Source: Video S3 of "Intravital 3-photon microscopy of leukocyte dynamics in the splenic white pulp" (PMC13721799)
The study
The authors built a platform that holds the surgically exposed spleen of a living, anaesthetised mouse still, so that cells deep inside it can be filmed by 3-photon microscopy and their movement measured.

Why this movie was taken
It lets cell movement be compared between tissues under the same kind of imaging. The paper lists inguinal lymph node, splenic white pulp (B and T cell zones) and splenic red pulp (the erythrocyte-rich part); a title card opens the lymph node part, and the parts appear to play one after another. Mice are XCR1-Venus, in which conventional type 1 dendritic cells are fluorescent (green). They received lymphocytes from ubiTomato donors, which express tdTomato (white). Magenta is second harmonic generation (SHG), a label-free signal from collagen. Excitation was at 1,300 nm; the methods give stacks of 13 planes 3 µm apart, every 30 s. The paper describes denoising and correction for autofluorescence and drift. The printed clock appears to be h:mm:ss and reads 0:45:00 in the last frame. Scale bar 25 µm in that frame.

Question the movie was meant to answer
How do the transferred lymphocytes move in each tissue region, and does their movement differ between regions?

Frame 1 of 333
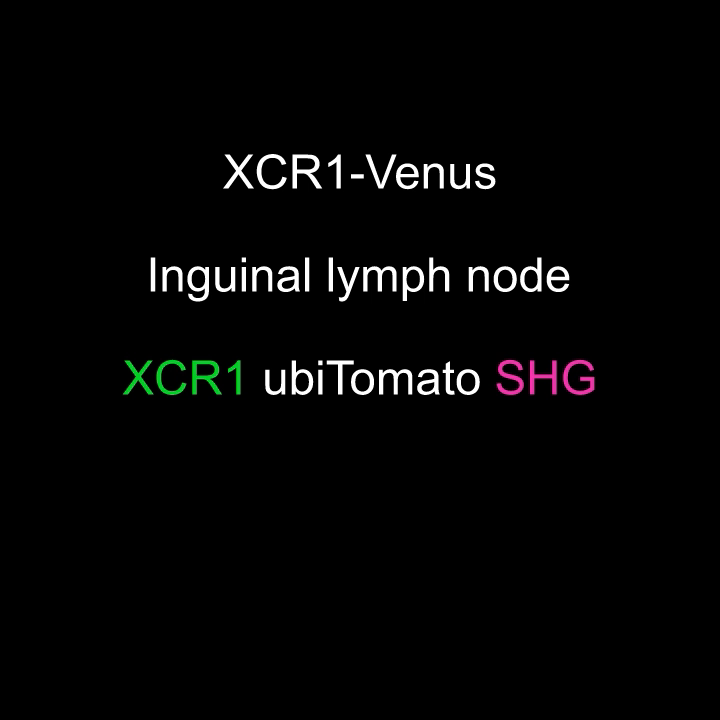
Lymphocytes patrol the body by leaving the blood, searching a lymphoid organ for antigen and moving on, and this experiment asks whether the tissue they are in changes how they move. Three components are labelled: transferred tdTomato lymphocytes, the host's resident XCR1-Venus type 1 dendritic cells, which specialise in cross-presenting antigen to CD8 T cells, and collagen, reported by SHG.

In lymph nodes, other work shows that lymphocytes enter through high endothelial venules and crawl by actin-driven amoeboid motility along fibroblastic reticular and dendritic cells. CCR7 ligands sustain T cell movement, while CXCL13 guides B cells in follicles; naive T cells typically move at about 10 µm/min and B cells more slowly. The spleen has no afferent lymph supply and receives its cells from blood. Its white pulp has comparable T and B zones, whereas red pulp is an open, blood-filled meshwork where cells may be carried by flow, adhere or crawl. Similar speeds in node and white pulp would suggest shared guidance; a different pattern in red pulp would point to its different scaffold and blood flow.

No tissue is visible yet: the title card only announces the inguinal lymph node, the reference organ, so the cells' state and motility cannot be judged.

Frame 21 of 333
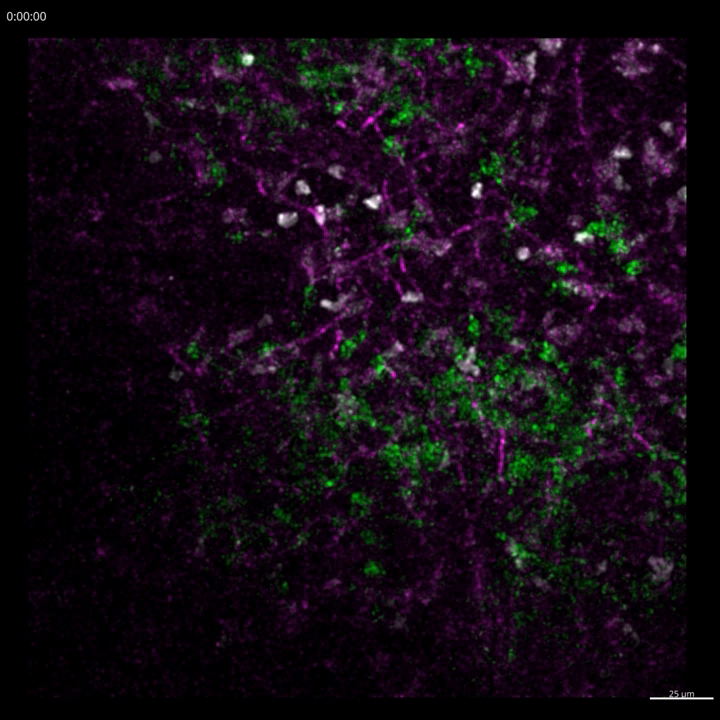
Transferred lymphocytes have entered the inguinal node and lie in its parenchyma among resident cDC1s and collagen. The brightest tdTomato cells are compact bodies about 6–8 µm across, the size expected of small resting lymphocytes. Some are rounded, while a few beside collagen strands are elongated. That asymmetry would fit amoeboid crawling, but one time point cannot show movement or direction.

The XCR1-Venus cells form irregular, patchy clusters, and at least one lymphocyte appears to touch them. This could be a brief scan or just overlap in depth. The thin, branching SHG strands are probably reticular fibres, which in lymph nodes are wrapped by fibroblastic reticular cells that lymphocytes use as tracks; those cells are unlabelled here. So many cDC1s suggest T cell-rich paracortex or its border, though no marker confirms the zone. Dimmer, larger tdTomato-channel patches may be out-of-focus cells or residual autofluorescence, so the compact cells are the safer ones to track.

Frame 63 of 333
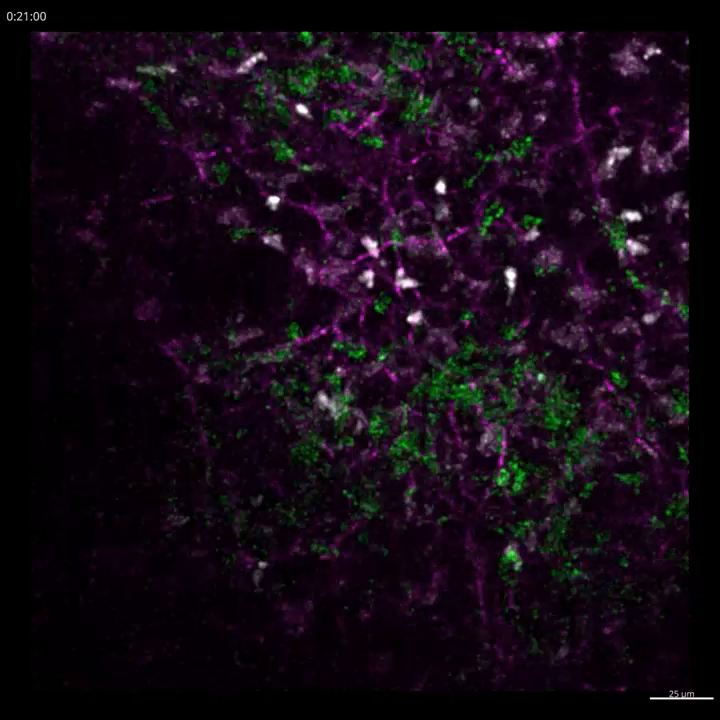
The lymphocytes are crawling through a tissue that itself stays in place. Over 21 minutes the compact, bright tdTomato cells are redistributed, while the main collagen strands keep their positions, so tissue drift cannot explain the change. Several lymphocytes are now drawn out, one with a narrow tail resembling a uropod, the actomyosin-contracting rear of an amoeboid cell. Many lie along SHG strands, which fits crawling on fibroblastic reticular cells but does not prove it. They head in no common direction, as expected of a search rather than flow. Some may also enter or leave the thin imaged volume, so speeds need continuous tracks.

The cDC1s change outline and some shift locally, but their network keeps its territory. One lymphocyte overlapping cDC1s at 14 minutes is no longer there at 17.5, suggesting a brief scan, if they truly touched.

Many of the dim tdTomato-channel patches have stayed put, so resident autofluorescent cells, perhaps macrophages, now seem likelier than out-of-focus lymphocytes.

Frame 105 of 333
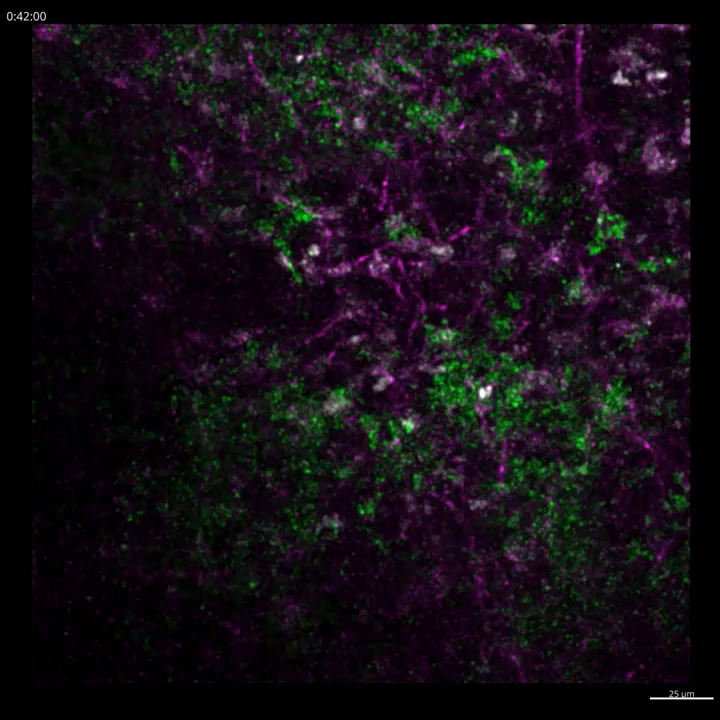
The lymphocytes go on searching, but some now collect at one place in the cDC1-dense area. No bright tdTomato cell lies there from about 28.5 to 35.5 minutes; from 36 minutes the spot is occupied in every 30-s view, by up to about four cells between 38 and 41.5 minutes and one at 42. They keep changing shape and arrangement, so they are probably pausing there in turn, drawn by a shared stromal path, a local chemokine or the cDC1s themselves. Six minutes of changing occupancy does not show the long-lived clustering that other work links to antigen recognition.

The cDC1s probe while remaining local. One, or a touching pair, stretches to roughly 35 µm by 28 minutes, overlapping a lymphocyte, then is compact by 31.5 with that bright cell gone. Reaching and retracting like this would let a sessile cell sample more passing lymphocytes.

Fewer bright lymphocytes at 42 minutes need not mean egress. Many SHG strands fade too and the Venus signal turns grainy; because SHG does not bleach, poorer optics or a depth shift is likelier than bleaching alone. Large dim tdTomato-channel patches persist, still favouring resident autofluorescent cells.

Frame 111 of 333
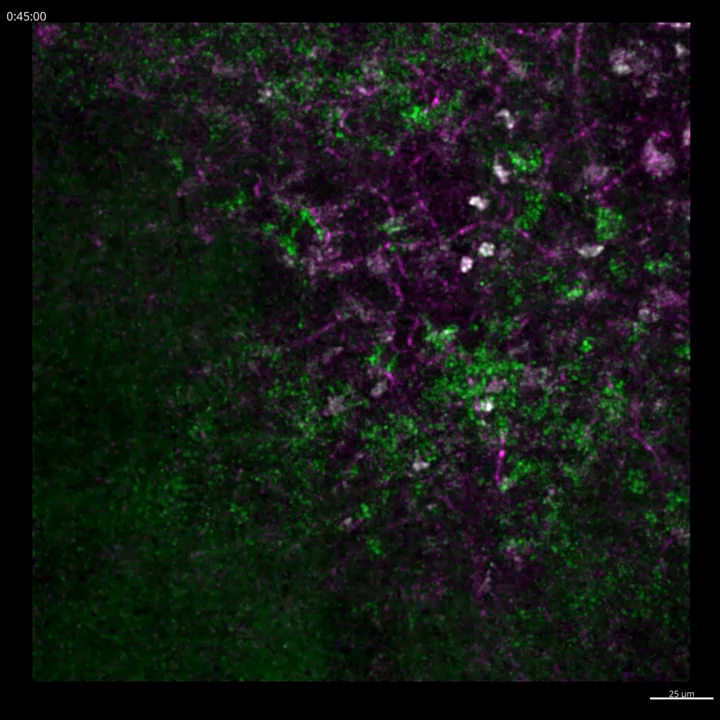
The lymphocytes alternate between pausing and crawling. One appears among the collagen strands at 43 minutes and, while changing shape, shifts by less than about 2 µm over the next two minutes. Two more appear just beyond it by 43.5 and make only short moves. Meanwhile, a stretched cell beside a cDC1 seems to advance about 7 µm in 30 s, or 14 µm/min, in the range of naive T cells, which average more than 10 µm/min in nodes (PMC4865483). Stop-and-go crawling of this kind is typical of searching lymphocytes in nodes.

With no obvious lateral path in, the newcomers probably climbed or sank into the imaged volume; exit from an unlabelled venule is possible but untested. Their return supports reading the earlier drop as changed visibility rather than egress.

Bright tdTomato signal persists in the cDC1-dense patch throughout these three minutes, so that place has now been occupied for about nine minutes, longer than the brief scans seen elsewhere, though cells may have replaced one another. The diffuse Venus-channel rise at one side lacks cell outlines, so it is probably background, not cDC1 recruitment.

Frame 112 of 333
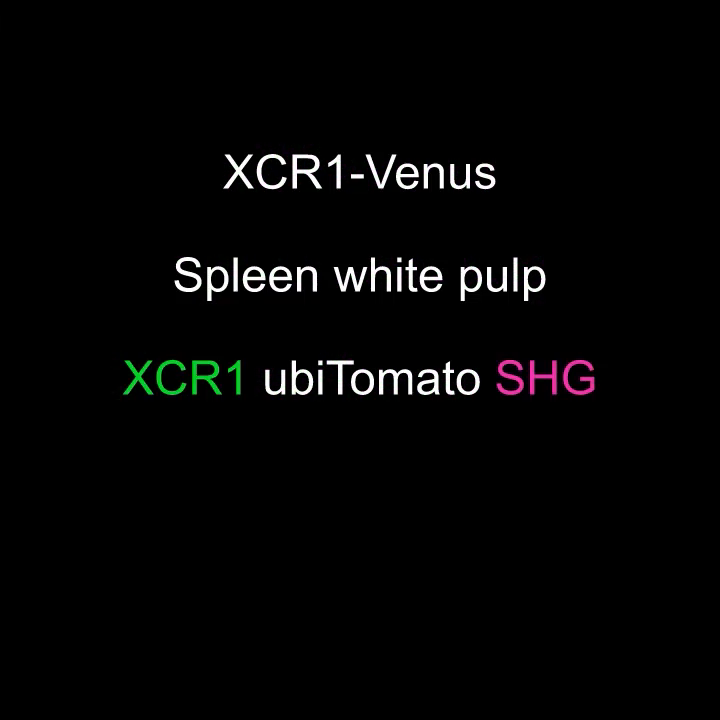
The comparison now moves from lymph node to splenic white pulp, so the cells' disappearance is a change of organ, not egress or death. The node's lymphocytes were last seen at 45 minutes, still scattered among stable collagen strands and cDC1s. They leave a reference pattern of stop-and-go crawling in no shared direction: bright cells followed for at least two minutes averaged about 4–5 µm/min in projection and paused in about a quarter of 30-s steps. This is slower than published node speeds, partly because depth movement is flattened and fast cells are soon lost. Some overlaps with cDC1s were brief, but one cDC1-dense patch stayed occupied for the last nine minutes.

The same three labels are announced, but no splenic tissue is visible yet. In other work, lymphocytes reach the white pulp from blood released around the marginal zone and in red pulp, and T cells follow perivascular stroma to bridging channels and then into the T zone (PMC7237890), where some cDC1s also reside. If stroma and chemokines set the pace, crawling here should resemble the node's. The card does not say whether this is a T or B zone. This matters because B cells usually crawl more slowly, so a speed difference could reflect cell type or zone rather than organ.

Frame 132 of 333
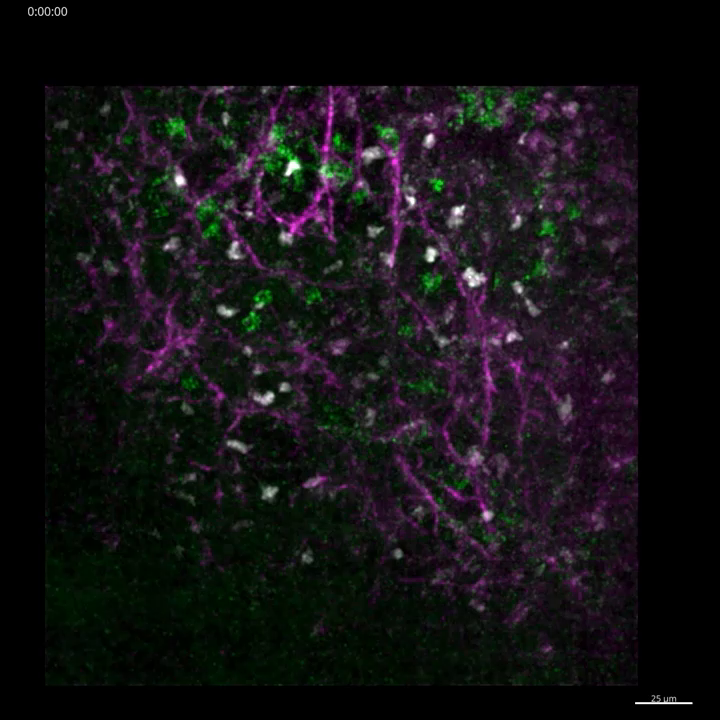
Transferred lymphocytes have homed to the splenic white pulp and are spread through it, rather than gathered around dendritic cells. The tdTomato cells are similar in size to those in the node, and the mix of rounded and elongated bodies fits a population that pauses and crawls. This is time zero of a new recording, though, so neither speed nor direction can be judged yet.

The cDC1s look more separate than the node's patchy clusters. Most lymphocytes lie clear of them, but one bright cell overlaps a cDC1-rich patch, either in contact or at another depth. Lymphocytes mixed with cDC1s suggest a T zone or its border, which the labels cannot confirm.

Collagen forms long, branching strands, probably reticular fibres and perhaps vessel sheaths. One loop about 30 µm across could enclose a small arteriole, but no vessel is labelled. All three signals fade toward one corner, so cells may be undetected rather than absent there.

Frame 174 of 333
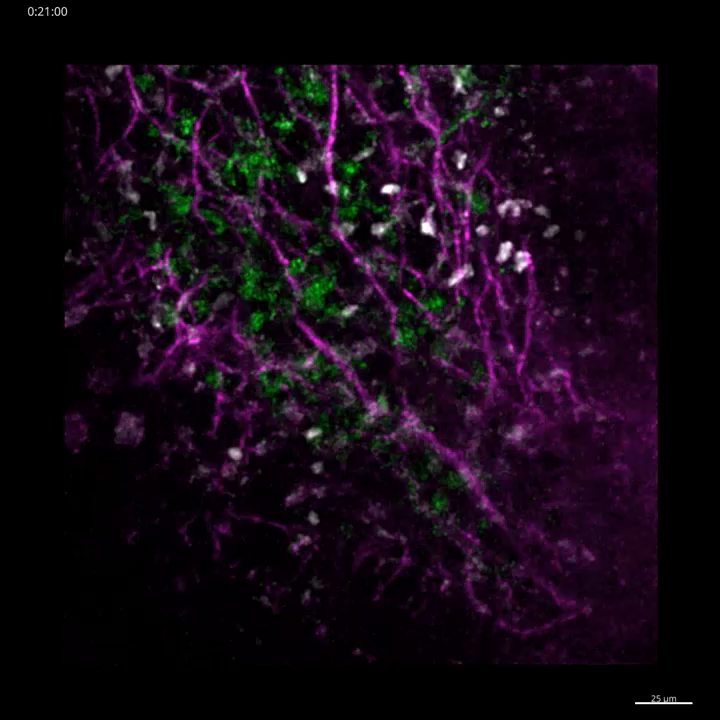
Lymphocytes alternate between travelling and holding still within the white pulp, consistent with amoeboid search. The bright tdTomato cell among cDC1s inside the collagen loop advances about 17 µm in the first seven minutes, then stays within about 4 µm until 15 minutes while partly overlapping a cDC1 patch. That is long for a passing scan, so it may be a sustained contact, though overlap in depth is possible. Several other cells overlap collagen strands: one is stretched along a strand at 3.5 minutes, another sits on a strand at 14, and by 21 a loose group lies among roughly parallel strands, as crawling on fibroblastic reticular cells would predict.

Unlike in the node, the collagen itself changes. The loop fades by about 10 minutes while long strands emerge, most likely because the imaged depth drifted rather than because collagen was remodelled so fast. Some lymphocyte turnover, and the apparent increase in cDC1s, is therefore probably a new layer coming into view, helped by lower background.

The cDC1s now form patches, so their earlier separation was not a reliable difference from the node. Two large, dim tdTomato-channel patches hold still from 14 to 21 minutes, suggesting resident autofluorescent cells, perhaps macrophages.

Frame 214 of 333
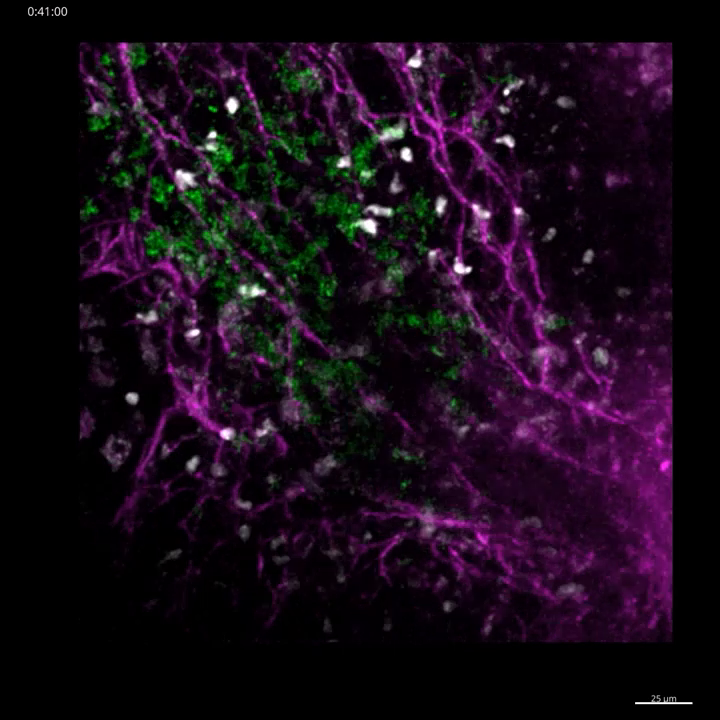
The lymphocytes are still searching individually, but some gather at one place for about 15 minutes. From 23 to 38 minutes two to about five bright tdTomato cells occupy a cDC1-rich spot in every 30-s view, most of them near 33 to 34 minutes, and by 41 minutes only one or two remain. Their shapes and arrangement keep changing, so different cells may be passing through. Like the crowded cDC1-dense patch in the node, this could mark a shared stromal path or local chemokine; antigen recognition is not shown.

Other lymphocytes disperse among the strands without a shared direction, arguing against transport by flow. Dimmer ones also occupy cDC1-poor tissue beyond the strand bundle, perhaps another compartment, such as a follicle.

The cDC1s keep their general territory while their patches change shape. The central strand shortens as others appear below it, still favouring depth drift over remodelling. One large, dim patch now shows a dark centre, perhaps a nucleus, strengthening the case for a resident macrophage.

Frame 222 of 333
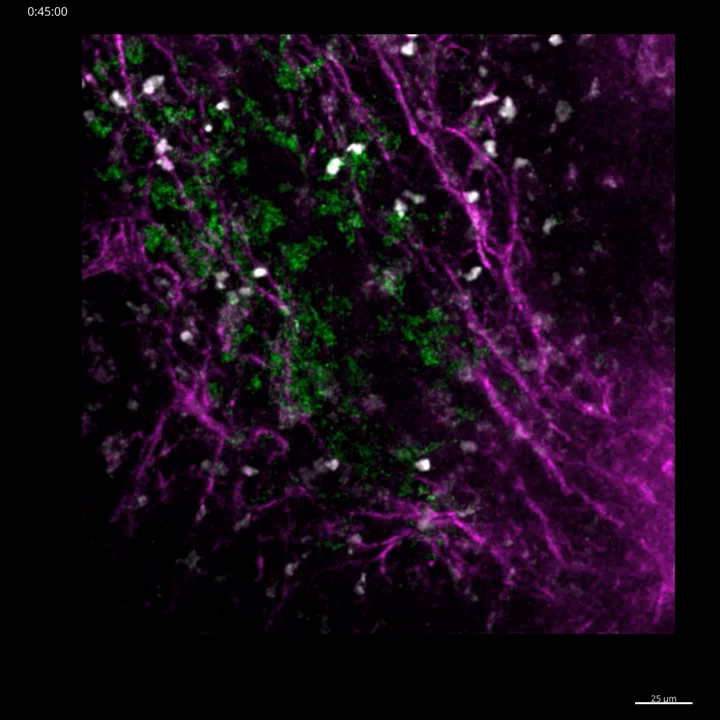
Several white pulp lymphocytes are now mostly pausing, reshaping on the spot rather than travelling. One near the cDC1s shifts only about 5 µm in four minutes. Another, beside a strand, moves back and forth and ends about 6 µm from its start. A third is faster, covering about 9 µm in 1.5 minutes before it is lost. This resembles the node's stop-and-go crawling, but three cells cannot show whether the average pace differs.

A steady tdTomato–Venus overlap lasts until 44 minutes, then its tdTomato part is gone by 44.5. The double signal covers about 70 µm², well over the size of the compact lymphocytes, so it could be a lymphocyte pressed against a cDC1 or a single phagocyte carrying tdTomato or autofluorescent material. Its loss would fit a contact ending or the cell leaving the imaged depth. Nearby, two almost stationary lymphocytes become a loose group of about four by 43.5, beside a strand and cDC1s, perhaps at a shared stromal path.

Strands fade and others emerge from about 43 minutes, so renewed depth drift probably accounts for some arrivals and losses, and makes contact durations minimum estimates.

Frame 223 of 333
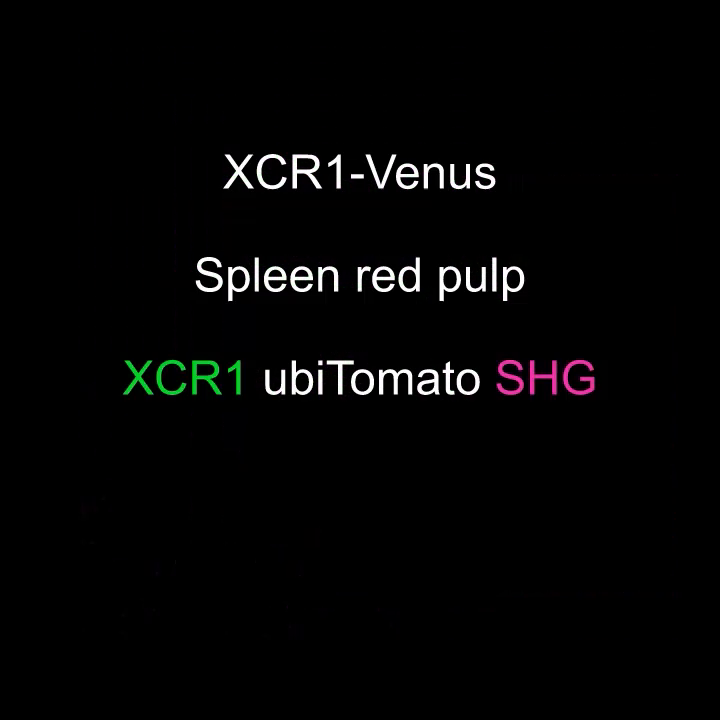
The comparison now moves from white pulp to red pulp, so the lymphocytes' disappearance is a change of region, not egress. At 45 minutes the white pulp lymphocytes were still scattered among collagen strands and cDC1 patches, some as close pairs. They leave a pattern much like the node's: stop-and-go crawling with no shared direction, at about 4 µm/min in projection against 4–5 in the node, with pauses in about 30% of 30-s steps against a quarter. Both organs also had a cDC1-rich spot where lymphocytes gathered for many minutes. That fits shared stromal guidance; depth drift, the unmarked zone and one recording per region make the small speed difference uninterpretable.

No red pulp tissue is visible yet. In other work, blood there empties into macrophage-lined cords and drains through slits into venous sinuses, with less of the CCR7-ligand and CXCL13 guidance found in white pulp. Lymphocytes carried by blood should probably appear in one view and be gone 30 s later, whereas adherent or crawling cells should persist. Red pulp macrophages, often autofluorescent from recycling erythrocytes, could make dim tdTomato-channel cells harder to interpret.

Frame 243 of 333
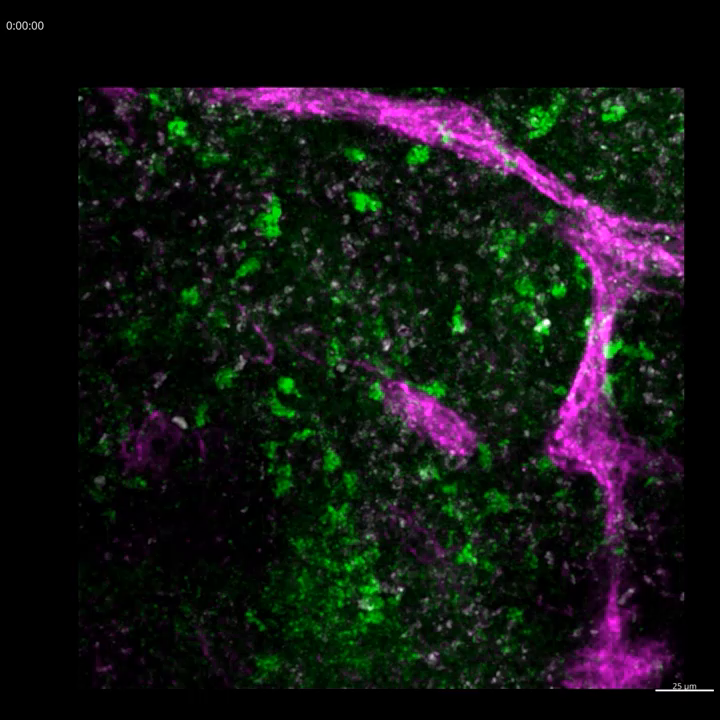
Few transferred lymphocytes stand out in the red pulp, in a very different scaffold from the white pulp's. Collagen here forms a branching cord about 10–18 µm thick, wider where it forks. This is probably a trabecula, the support that runs in from the capsule and can carry veins. The thin reticular strands seen along lymphocytes in the other regions are scarce, so crawling cells may lack those guides, though non-collagenous stroma is invisible here.

Only a few tdTomato cells are bright. One overlaps a cDC1 near the trabecula, and an elongated one lies beside a fainter collagen patch. The many dim specks, about 3–5 µm across, are small for whole lymphocytes and may be autofluorescent erythrocytes or macrophage granules, so they should not be counted as transferred cells.

The cDC1s are mostly separate, compact bodies, some bordering the trabecula, with a hazier concentration away from it. This is time zero, so flow, adhesion and crawling cannot yet be told apart.

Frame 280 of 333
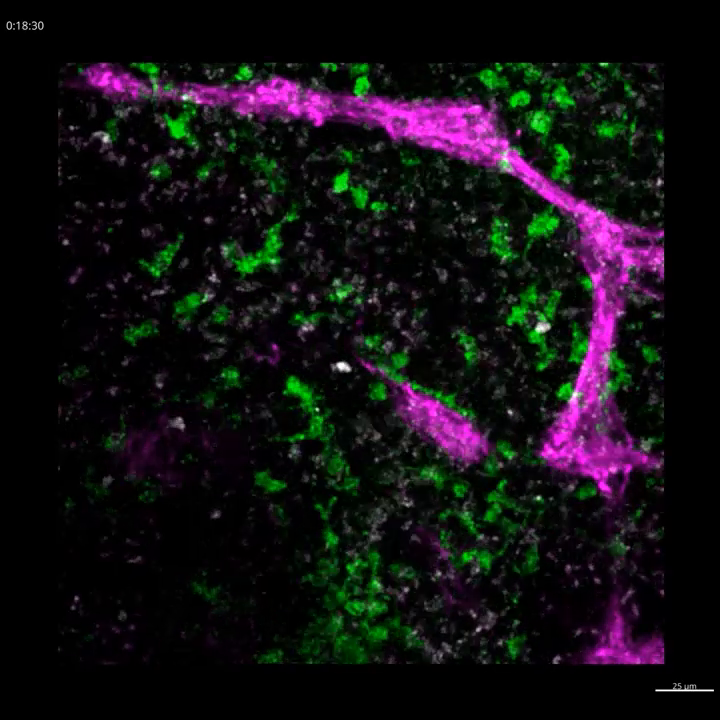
The bright lymphocytes in the red pulp are mostly held in place rather than searching or being swept along in blood. Two of them, one beside a cDC1 near the trabecula and one at the tip of a thin collagen strand, stay within about 3 µm of their sites for nearly all of 18.5 minutes while changing shape. A third, by the faint collagen patch, slips about 5 µm between 4.5 and 7.5 minutes and otherwise holds. That contrasts with the faster cells of node and white pulp and probably reflects adhesion, perhaps to stroma or macrophages, or weaker chemokine drive. A fourth bright cell comes and goes at one site, at 0.5, 2 and then 4 to 6.5 minutes, shifting by only a few micrometres, so it too is lingering, probably at the edge of the imaged depth, rather than flowing past.

The lymphocyte–cDC1 overlap persists throughout, longer than most elsewhere, while the dendritic cell reshapes around it; a stable contact is plausible, but antigen recognition or uptake is untested.

The cDC1s are not as compact as they first looked: several extend processes, one to roughly 30 µm, yet keep their territory. Falling haze and a fading lower trabecular branch suggest that a depth shift also reveals more of them.

